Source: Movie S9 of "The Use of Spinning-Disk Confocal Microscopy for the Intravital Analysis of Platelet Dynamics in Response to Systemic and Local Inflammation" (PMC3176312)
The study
The authors develop ways to see platelets inside living, anaesthetised mice, using either an injected fluorescent antibody (anti-CD49b) or a transgenic mouse with fluorescent platelets, and film them in several tissues with and without the bacterial product LPS.

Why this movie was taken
It is the untreated (no LPS) liver of a CD41-YFP ki/+ mouse, in which platelets are seen without any added platelet label. Only a fraction of platelets carry YFP (about 20% on average in this study), so most are invisible. Green shows both YFP+ platelets and the liver's own autofluorescence, which also helps reveal the vessels (sinusoids). Blue is Alexa Fluor 647 anti-Gr-1, labelling neutrophils. Single panel, externalised liver, inverted spinning-disk confocal, 20×/0.70 objective. Colours are captured one after another, so fast objects may be offset between channels. Scale bar 20 µm; no clock is printed and the frame interval is not stated.

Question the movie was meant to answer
How do platelets behave in the liver vessels of an untreated mouse, and what contact, if any, do they have with vessel walls and neutrophils?

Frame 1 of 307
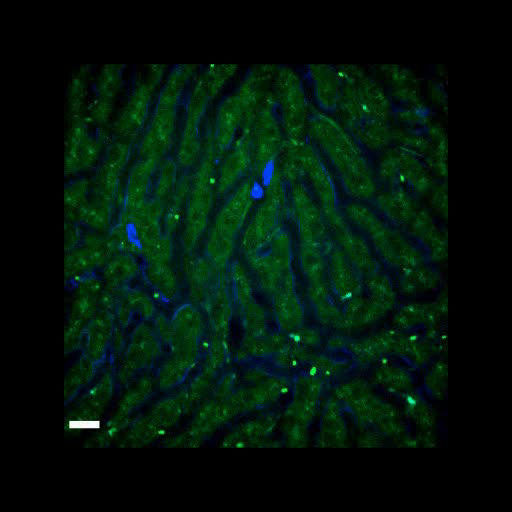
The liver's microcirculation is seen here at rest. Hepatocytes, glowing with their own autofluorescence (probably flavins and lipofuscin), form plates, and the dark branching channels between them are sinusoids. These capillaries normally carry mixed portal and arterial blood slowly toward central veins, past fenestrated endothelium and resident Kupffer cells, so blood cells travel close to the wall and can easily touch it.

The compact bright spots about 2–4 µm across, some clearly inside sinusoids, are probably YFP+ platelets. Spots over the plates, or with signal in both channels, could instead be autofluorescent granules or debris-laden cells. Most platelets carry no YFP, so a bare neutrophil or vessel wall is not necessarily platelet-free.

Only three prominent Gr-1+ neutrophils are in view, which fits an uninflamed liver. Two sit close together in neighbouring sinusoid segments, one rounded and one stretched to roughly 17 µm; the third tapers along its channel. Such elongation could reflect squeezing through a narrow vessel or crawling. Faint Gr-1 signal along the sinusoids may be antibody in plasma or weak binding to the lining.

No obvious platelet cluster coats these neutrophils. A still image cannot separate passing from adherent cells, so the coming frames must show whether platelets flow freely, pause on the wall or contact neutrophils.

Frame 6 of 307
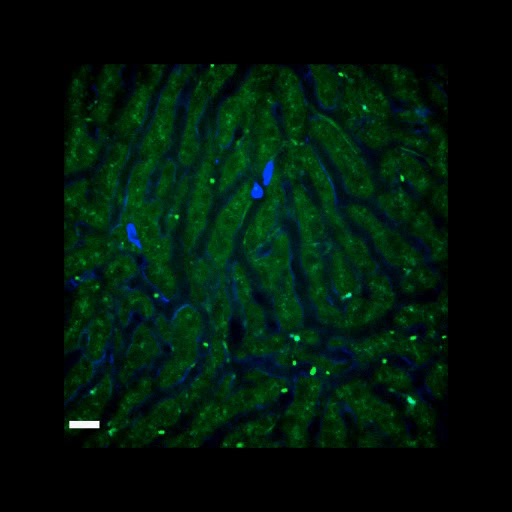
The liver has not yet been sampled a second time, so nothing new can be read about its platelets or neutrophils. All three Gr-1+ cells and every compact YFP-channel spot match the first image, but so do the faint streaks in the sinusoids, including one just below the rounded neutrophil. Streaks of this kind are probably platelets smeared by flow, and moving platelets could not leave the same streak in successive exposures. The stillness therefore reflects one image being repeated, not blood stopping or platelets arresting on the wall.

Whether the neutrophils are held by adhesion, lodged in narrow segments or merely passing is still open, as is whether any compact spot near the broader sinusoid junction is a wall-bound platelet or a fixed autofluorescent granule. The streaks themselves are the first hint that some platelets travel fast here. The next true update must show which bodies stay and which are carried away.

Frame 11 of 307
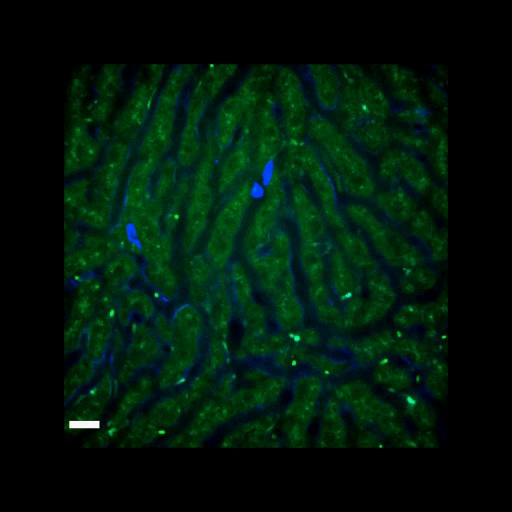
Platelets are moving through these sinusoids, and most of their contact with the wall looks brief. Several compact YFP-channel spots have vanished, including the largest in the broad sinusoid and one in the channel beside the neutrophil pair, while others have appeared elsewhere. Fixed autofluorescent granules would not turn over like this, so these were probably YFP+ platelets carried away or out of the focal plane. Faint streaks along some channels, including one just below the rounded neutrophil, are also gone; they were probably fast platelets smeared during exposure.

A smaller set stays: the dual-signal bodies, probably autofluorescent Kupffer cells or debris, and a few YFP-only spots that may be briefly adherent platelets. All three neutrophils keep their places across this true update, the first sign that they are held in the sinusoids rather than passing, and none has a platelet visibly attached.

The turnover came in one step, with near-identical images afterward, so this counts as a single new time sample.

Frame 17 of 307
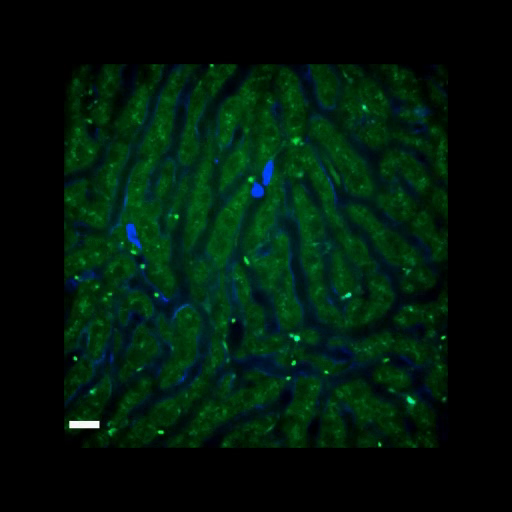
Platelets have now reached the neutrophils, giving the first possible contacts in this untreated liver. One compact YFP+ body, probably a platelet, lies against the tip of the rounded Gr-1+ cell. Another sits just off the tapered end of the third neutrophil, with one more a little farther along the same sinusoid. None was there before. Their compact outlines suggest slow or paused platelets, since fast ones should smear. A neutrophil partly filling a narrow sinusoid could simply slow them; selectin- or integrin-mediated adhesion is also possible. The channels are captured in turn, so true contact with a moving platelet remains uncertain.

Elsewhere, turnover continues: some spots have gone and new ones lie in other channels, while a few in the broad sinusoid and along the third neutrophil's vessel persist, consistent with brief wall adhesion. The neutrophils keep their positions and outlines. The changes again came in one step followed by repeated images, so these contacts are effectively a single time sample and their duration is unknown.

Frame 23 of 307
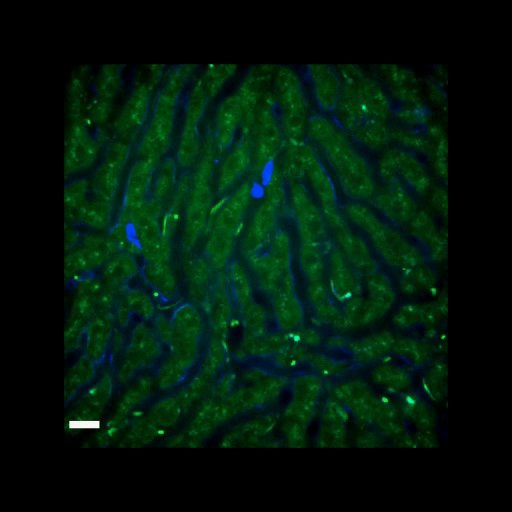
The platelets seen at the neutrophils have let go or simply passed by, so those contacts were brief. The YFP+ body at the rounded Gr-1+ cell's tip is gone, as are the one beside the third neutrophil's tapered end and the next one along. Each was present in only one distinct image, which favours slowing at a partly blocked sinusoid or weak, reversible binding over firm adhesion.

Free flow is now easier to see. Several sinusoids hold thin YFP streaks, some roughly 12 µm long and following the channel's curve, far longer than a platelet. These are probably platelets smeared by travel during exposure; a single streak gives no direction.

A few compact spots persist, including one farther along the third neutrophil's vessel and some in the broad sinusoid, so a minority may be wall-adherent, though fixed autofluorescent granules are not excluded. The neutrophils remain held, unchanged in outline. Again, this is one step followed by repeated images.

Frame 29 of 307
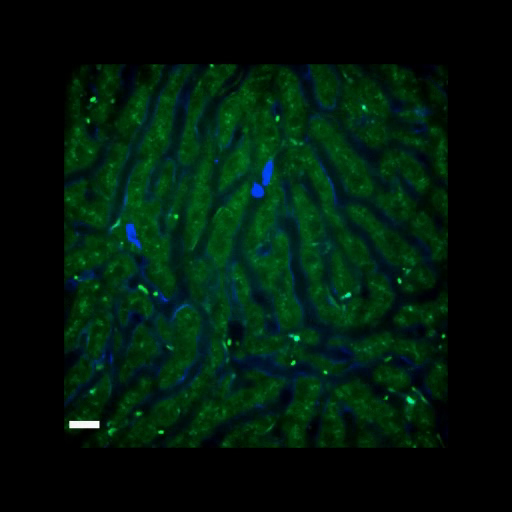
Blood keeps carrying most platelets past the wall, while a few stay put. The long YFP streaks in the sinusoids below the neutrophil pair have gone, leaving only fainter, thinner ones, and the cluster at the edge of the dark oval space has been replaced by two separate spots lower down. These could be the same platelets displaced or new arrivals; one step cannot tell.

The strongest case for adhesion is the compact spot farther along the third neutrophil's vessel. It holds its place although a streak ran close by in the previous image, and a new elongated body about 7 µm long now lies just behind it. That body may be a slowing platelet or two touching, but the gap between it and the spot argues against an aggregate. A narrow Gr-1+ patch beside the persistent spot could be part of a neutrophil or labelled lining.

All three neutrophils remain held and free of visible platelets; the new dual-channel signal near the third is separated from it by tissue.

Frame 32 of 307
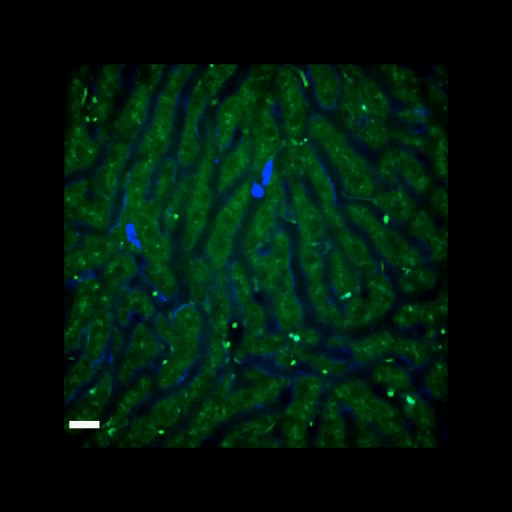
Flowing blood has cleared the elongated YFP+ body that lay behind the compact spot along the third neutrophil's vessel, so it was a passing or briefly slowed platelet (or pair), not the start of an aggregate. The spot itself stays, as do the two in the broad sinusoid. Such persistence beside constant turnover fits a small wall-adherent minority, though fixed autofluorescent granules remain possible.

New platelets arrive elsewhere at apparently different speeds. To the right of the neutrophil pair, a short streak ends in a brighter head, perhaps a platelet slowing or pausing during exposure. Farther off, a faint curved streak roughly 20 µm long traces a sinusoid, with a bright compact body lying beyond its end; whether they are the same platelet is unclear. Another compact body has appeared inside the dark oval space, supporting its being a vessel lumen.

All three neutrophils remain held and unchanged in outline, and none gains a clear platelet contact.

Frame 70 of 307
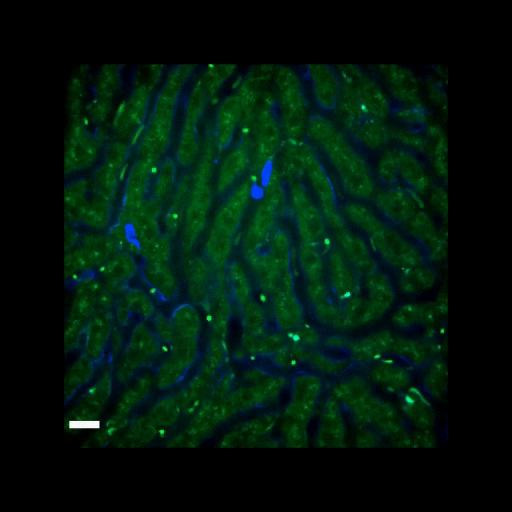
Platelets here bind loosely enough to creep along the wall before letting go, while most stream past. One of the two spots persisting in the broad sinusoid edges toward its neighbour, about 6 µm in all relative to the tissue and fastest at the end, and is then gone. A fixed autofluorescent granule should not travel, so it was probably a platelet whose bonds break and re-form. A body soon abuts the neighbour for a single update and leaves it alone again, so direct contact built no aggregate. The spot along the third neutrophil's vessel also creeps, by about 3 µm, and stays.

In another lower sinusoid, a body about 4–6 µm long has kept its place in nearly every update while swinging in angle and changing outline, as a platelet tethered in flow would. Another, in a narrow sinusoid below the third neutrophil, settled early and is still there.

A YFP+ body about 3 µm across now touches or nearly touches the tip of the rounded neutrophil, the site of an earlier brief contact, and has held there for two updates. Trapping beside a partly blocked lumen or receptor-mediated binding could explain it. None of the three Gr-1+ cells has clearly travelled, and streaks near the third show continuing flow.

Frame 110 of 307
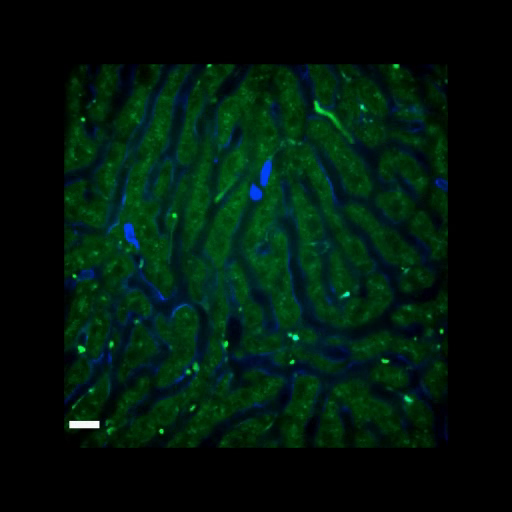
Platelets held at the rounded neutrophil's tip apparently slip past the cell and leave, so this longer contact was also reversible. The YFP+ body sits at the tip for some time, then a similar body lies on the cell's opposite side and holds there while elongated bodies trail away down the same sinusoid; at least three are visible at once, so more than one platelet passed this way. Finally the neutrophil is bare. If the body at the tip is the one that emerges, blood flows from tip toward rounded end, and the neutrophil only partly blocks the lumen. Squeezing through a narrow gap fits, though brief receptor binding could add to the delay.

Wall contacts end too, and by travel rather than sudden loss: the compact spot along the third neutrophil's vessel shifts about 8 µm along it over a few updates and is then gone. That is slow, stop-and-go movement of a weakly bound platelet, and no fixed granule would do it. Other bodies take up new wall positions, including one in a lower sinusoid that is still held and one that stayed several updates where the vessel beyond the third neutrophil bends. The remaining broad-sinusoid spot persists. Elsewhere, a bright streak about 35 µm long follows a sinusoid, probably a platelet in flow.

The three neutrophils stay lodged; the rounded one's tip has sharpened again. A dim Gr-1+ outline new at the edge may be another leukocyte passing.

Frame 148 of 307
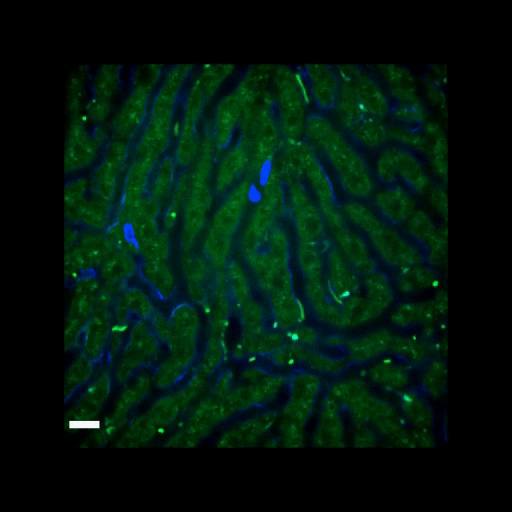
New platelets settle on the sinusoid wall while faster ones keep streaming past. At the edge of the dark oval vessel lumen, a small YFP+ body appears in a place that was empty before and then holds. Where the vessel running away from the third neutrophil bends, another about 3 µm across appears partway through and holds at the outer edge of the curve for three updates. Both arrived in a single step, so they are platelets that stopped, not granules. Slower flow near the wall or weak receptor binding could retain them.

The long-persistent spot in the channel between that neutrophil and the pair stays alone: a second body lies beside it briefly, then is gone. The broad-sinusoid spot also remains. Held bodies here do not recruit passers-by, which would fit unactivated platelets.

An elongated YFP+ body appears just past the rounded neutrophil's blunt end in one update only, consistent with flow continuing around it. The neutrophils stay lodged, though the rounded one becomes more teardrop-shaped. Beyond the third, a dim Gr-1+ body slowly brightens into a cell-sized outline, perhaps a held leukocyte coming into the focal plane. The dim Gr-1+ outline at the edge has gone, supporting a passing leukocyte.

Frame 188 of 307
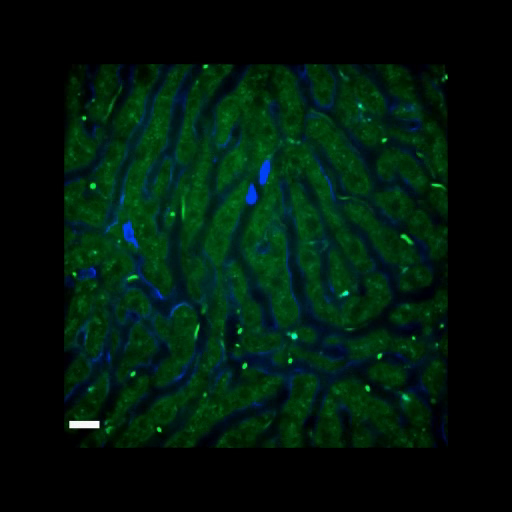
Platelets here show an intermediate behaviour between streaming and arrest: slow, stop-and-go travel along the wall. In the sinusoid leading toward the third neutrophil, a compact YFP+ body about 4 µm across holds beside the Gr-1+ lining, then shifts roughly 5 µm toward that cell, and is gone by the next update. Weak bonds that form and break could produce this, as could a narrow lumen. Another body arrives in a channel nearby and is still held. The one at the outer bend has left, whereas the spots in the broad sinusoid and between the neutrophils remain, without clusters.

The rounded neutrophil is not completely fixed. It stretches while an elongated YFP+ body lies just beyond its blunt end, then regains its teardrop shape, bare, about 2 µm farther from its stretched neighbour. Blood cells squeezing past may deform and nudge it; early crawling is also possible. The other two remain lodged, while streaks elsewhere show continuing flow.

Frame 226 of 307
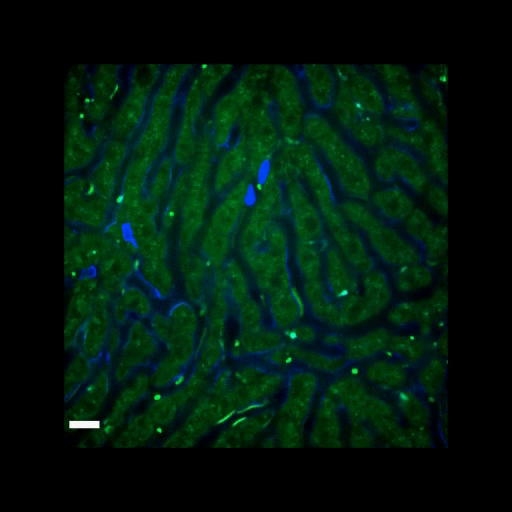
A YFP+ platelet lodges between the paired neutrophils and stays, one of the more sustained platelet-neutrophil contacts so far. The compact body, about 3-4 µm long, appears early in this interval and holds through many updates. It now abuts the near end of the stretched Gr-1+ cell, with a small gap to its partner's tip. While it is held, an elongated YFP+ body appears beyond the partner's blunt end and is then gone, so blood probably still passes. The neutrophils therefore seem not to plug the lumen completely, yet the narrow space between them could trap a platelet without receptor binding.

Wall behaviour remains mixed. The broad-sinusoid spot and the one between the third neutrophil and the pair persist, while platelets repeatedly appear beside fixed dual-signal debris or a possible Kupffer cell and leave. No cluster grows, and bright streaks up to roughly 20 µm long show brisk flow elsewhere. All three neutrophils remain in place with only slight changes in outline.

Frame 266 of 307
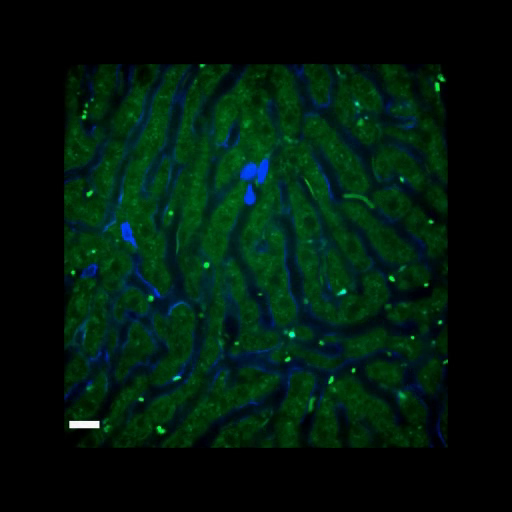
A fourth Gr-1+ neutrophil joins the held pair, and it arrives after the platelet lodged there has left. That YFP+ body stays between the two cells early on, then is gone for several updates before the newcomer appears, so the contact was reversible and a visible platelet bridge did not capture the neutrophil. The new cell, about 12 µm long, appears abruptly in the adjoining branch, probably carried by blood and stopped where the occupied junction is narrow; adhesion to endothelium or its neighbours is also possible. Faint YFP signal appears with it at the stretched cell's near end, perhaps a platelet swept in or out of focus there; YFP-negative platelets would be invisible.

Farther right, a platelet appears to brake: a thin streak ends in a compact body, which stays in almost the same place, then is gone. Other wall contacts last longer. A bright body settles in a channel below that site and is still held, as is one in the third neutrophil's vessel, which was briefly joined or replaced by a larger body. The one at the oval lumen's edge also remains. Curved streaks about 20 µm long show continuing flow, while the broad-sinusoid spot persists alone.

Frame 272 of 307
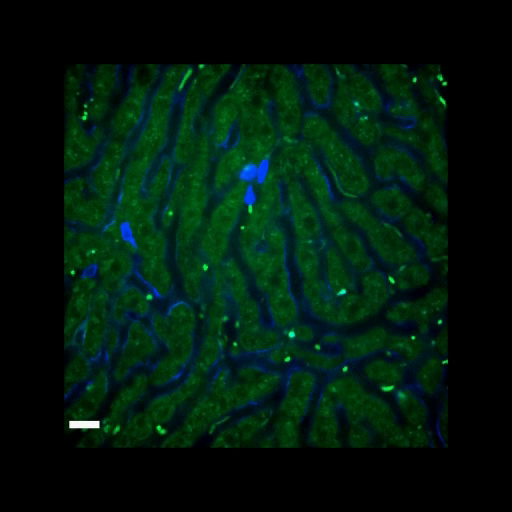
Platelets continue to slip past the lodged neutrophils rather than building up on them, even with a fourth cell at the junction. An elongated YFP+ body about 5–6 µm long now touches the blunt end of the rounded Gr-1+ cell, and a smaller one lies about 12 µm farther along the same sinusoid. The faint YFP signal that appeared between the neutrophils with the newcomer has gone at the same step. A platelet squeezing around the cell and emerging on its far side would fit the flow direction inferred earlier, but two new arrivals cannot be excluded. The rounded neutrophil itself has not moved.

The newcomer stays in place, so it was retained rather than just passing. YFP signal now overlaps it, possibly a platelet touching it or lying above or below it.

In the lower sinusoids, two compact bodies appear shifted by roughly 3–5 µm, suggesting slow wall travel if they are the same platelets. Two elongated bodies have left. The broad-sinusoid spot, the body at the oval lumen's edge and the bright one that settled farther right all hold their places without clusters.

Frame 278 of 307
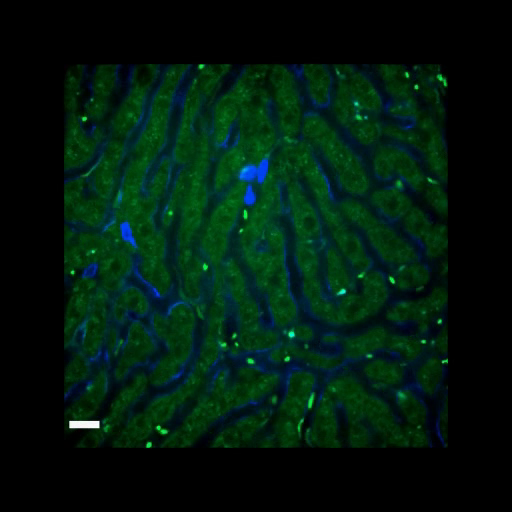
A platelet that touched the rounded neutrophil's blunt end has come free, probably carried off slowly by weak flow behind the partly blocked lumen. The elongated YFP+ body now sits across a clear gap, about 4-5 µm farther along, and the smaller one ahead of it has shifted about 2 µm the same way. If these are the same two platelets, their shared direction supports flow from the neutrophil's tip toward its blunt end. The short steps could also reflect wall friction or weak bonds. The neutrophil has hardly moved and is bare again, so this contact was also reversible.

The fourth neutrophil stays lodged, and the YFP signal on it is brighter and has slid about 2–3 µm toward the cell's outer end. A platelet gliding over the cell surface fits, though one passing above or below in depth could look the same.

Elsewhere, new streaks about 10 µm long in a lower sinusoid show faster flow. A compact body along the third neutrophil's vessel and several in the lower channels have left, including one that had been held for many updates, so even long arrests here end. The broad-sinusoid spot persists without a cluster. These changes came in a single update, so no speeds can be given.

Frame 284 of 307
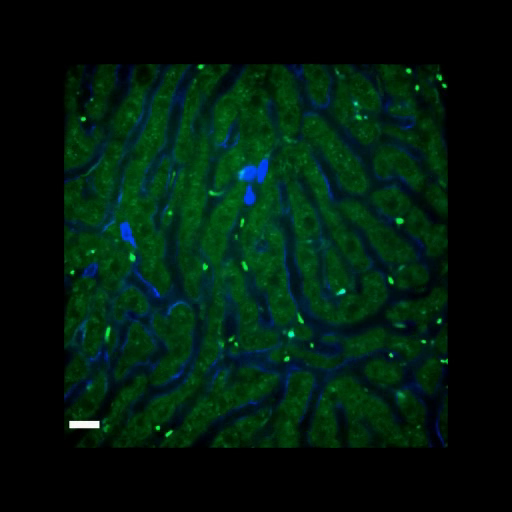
Two platelets leaving the rounded neutrophil keep drifting as a pair, so slow blood flow is the likeliest driver. The elongated YFP+ body and the smaller one ahead of it have each moved about 5–6 µm farther from the cell's blunt end, keeping their order and nearly their spacing. A second matching shift strengthens the case that these are the same platelets, moving past a neutrophil that only partly fills its sinusoid.

YFP signal on the fourth neutrophil has slid again, by about 2 µm, and now lies near the cell's outer end while the cell barely moves. A second step of similar size in the same direction makes a platelet gliding over its surface more likely, although one passing above or below it is not excluded. A curved streak about 10 µm long with a brighter end lies in a channel nearby, so flow continues there.

A compact body now sits just beyond the third neutrophil's tapered end, separated by a small gap. The elongated body in the lower channel has left; the persistent wall spots remain without clusters. All these changes came in one update.

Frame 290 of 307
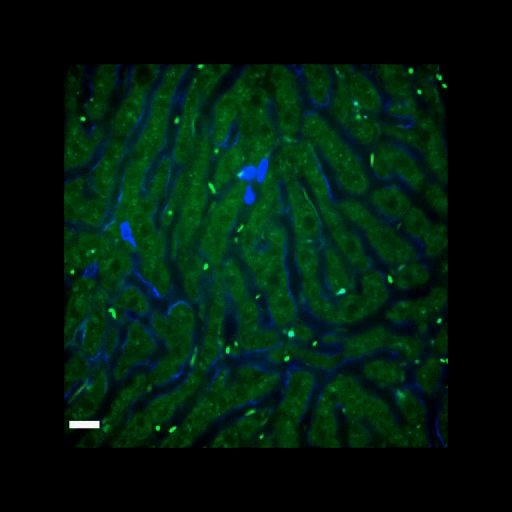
Blood flow continues to carry the two platelets away from the rounded neutrophil, but less evenly. The elongated YFP+ body advances about 4 µm and the smaller one ahead only 1–2 µm, so their gap shrinks. The elongated body also lies at a new angle, as if tumbling, which fits a platelet carried by slow flow better than one firmly bound. The leader may be braking through wall friction or weak bonds.

The compact body near the third neutrophil's tapered end has gone, so its stay there was brief. On the fourth neutrophil, YFP signal remains at the outer tip, now more compact and slightly protruding. That supports a platelet held at the cell edge, although overlap in depth is still possible.

In the nearby channel, an elongated body about 7 µm long replaces the curved streak; it may be the same platelet slowing or a new arrival. A thin streak roughly 20 µm long shows faster flow elsewhere. The neutrophils stay lodged, and the two persistent wall spots recruit no clusters.

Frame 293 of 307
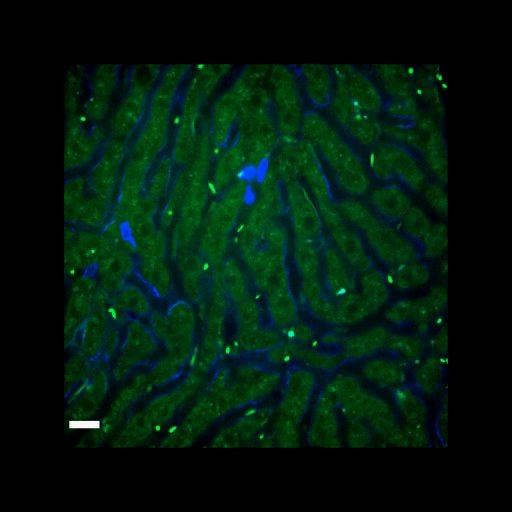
No new platelet behaviour can be read from this interval, because the movie is still showing the same time sample. The two platelets downstream of the rounded neutrophil, the YFP signal at the fourth neutrophil's outer tip and all four Gr-1+ cells are unchanged. So are the thin streaks in the sinusoids, which probably mark platelets smeared by flow. Moving platelets could not leave identical streaks in successive exposures, so the stillness reflects a repeated image rather than blood stopping or platelets arresting.

The drifting pair therefore cannot be said to have paused, and the platelet-like signal on the fourth neutrophil gains no extra evidence of firm attachment. The next true update must show whether that signal stays with the cell or slides off, as the earlier platelet contacts with neutrophils did.

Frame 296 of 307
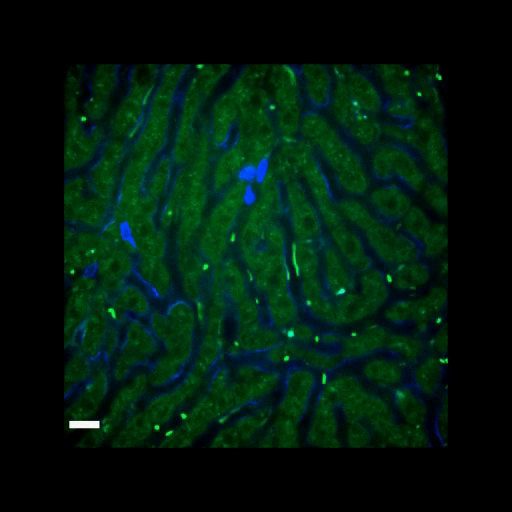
The platelet-like YFP signal on the fourth neutrophil has gone while the cell stays lodged, so this contact was also short-lived. In a true update at last, the outer tip is bare and the cell barely changes outline. Detachment into flow fits the steady slide toward that tip, although a platelet drifting out of the focal plane would look the same.

Downstream of the rounded neutrophil, only one elongated YFP+ body remains where two were drifting. Its length and brightness match the trailing platelet, which would have advanced about 8 µm; the leader was smaller and dimmer and would have had to shift sideways and slightly back. The leader has probably been carried off, perhaps as the short streak in the continuing channel.

A streak roughly 20 µm long, with a thinner one beside it, now marks brisk flow in the long neighbouring sinusoid, while a compact body sits farther along. In the broad sinusoid and between the third neutrophil and the cluster, the persistent spots stay solitary, so brief arrest still does not build aggregates.

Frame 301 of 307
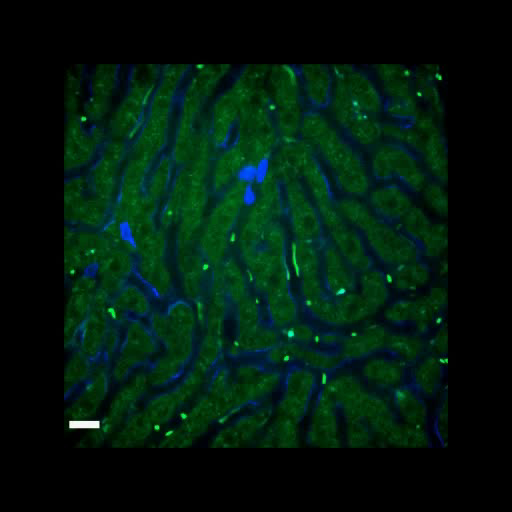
The liver shows no new platelet or neutrophil behaviour here, because the same time sample is still on display. The paired streaks in the long sinusoid, probably platelets smeared by brisk flow, keep exactly the same shape and place, which moving platelets could not do in fresh exposures. The single elongated YFP+ body downstream of the rounded neutrophil therefore cannot be said to have stopped, and the compact bodies in the lower channels gain no extra evidence of wall adhesion.

All four Gr-1+ cells are unchanged and the fourth still has no bright YFP+ body at its outer tip, but this is the same observation as before, so it does not show how long the cell stays bare. The slight coarsening of hepatocyte and sinusoid texture at the end is compression, not a change in autofluorescence or lining label.

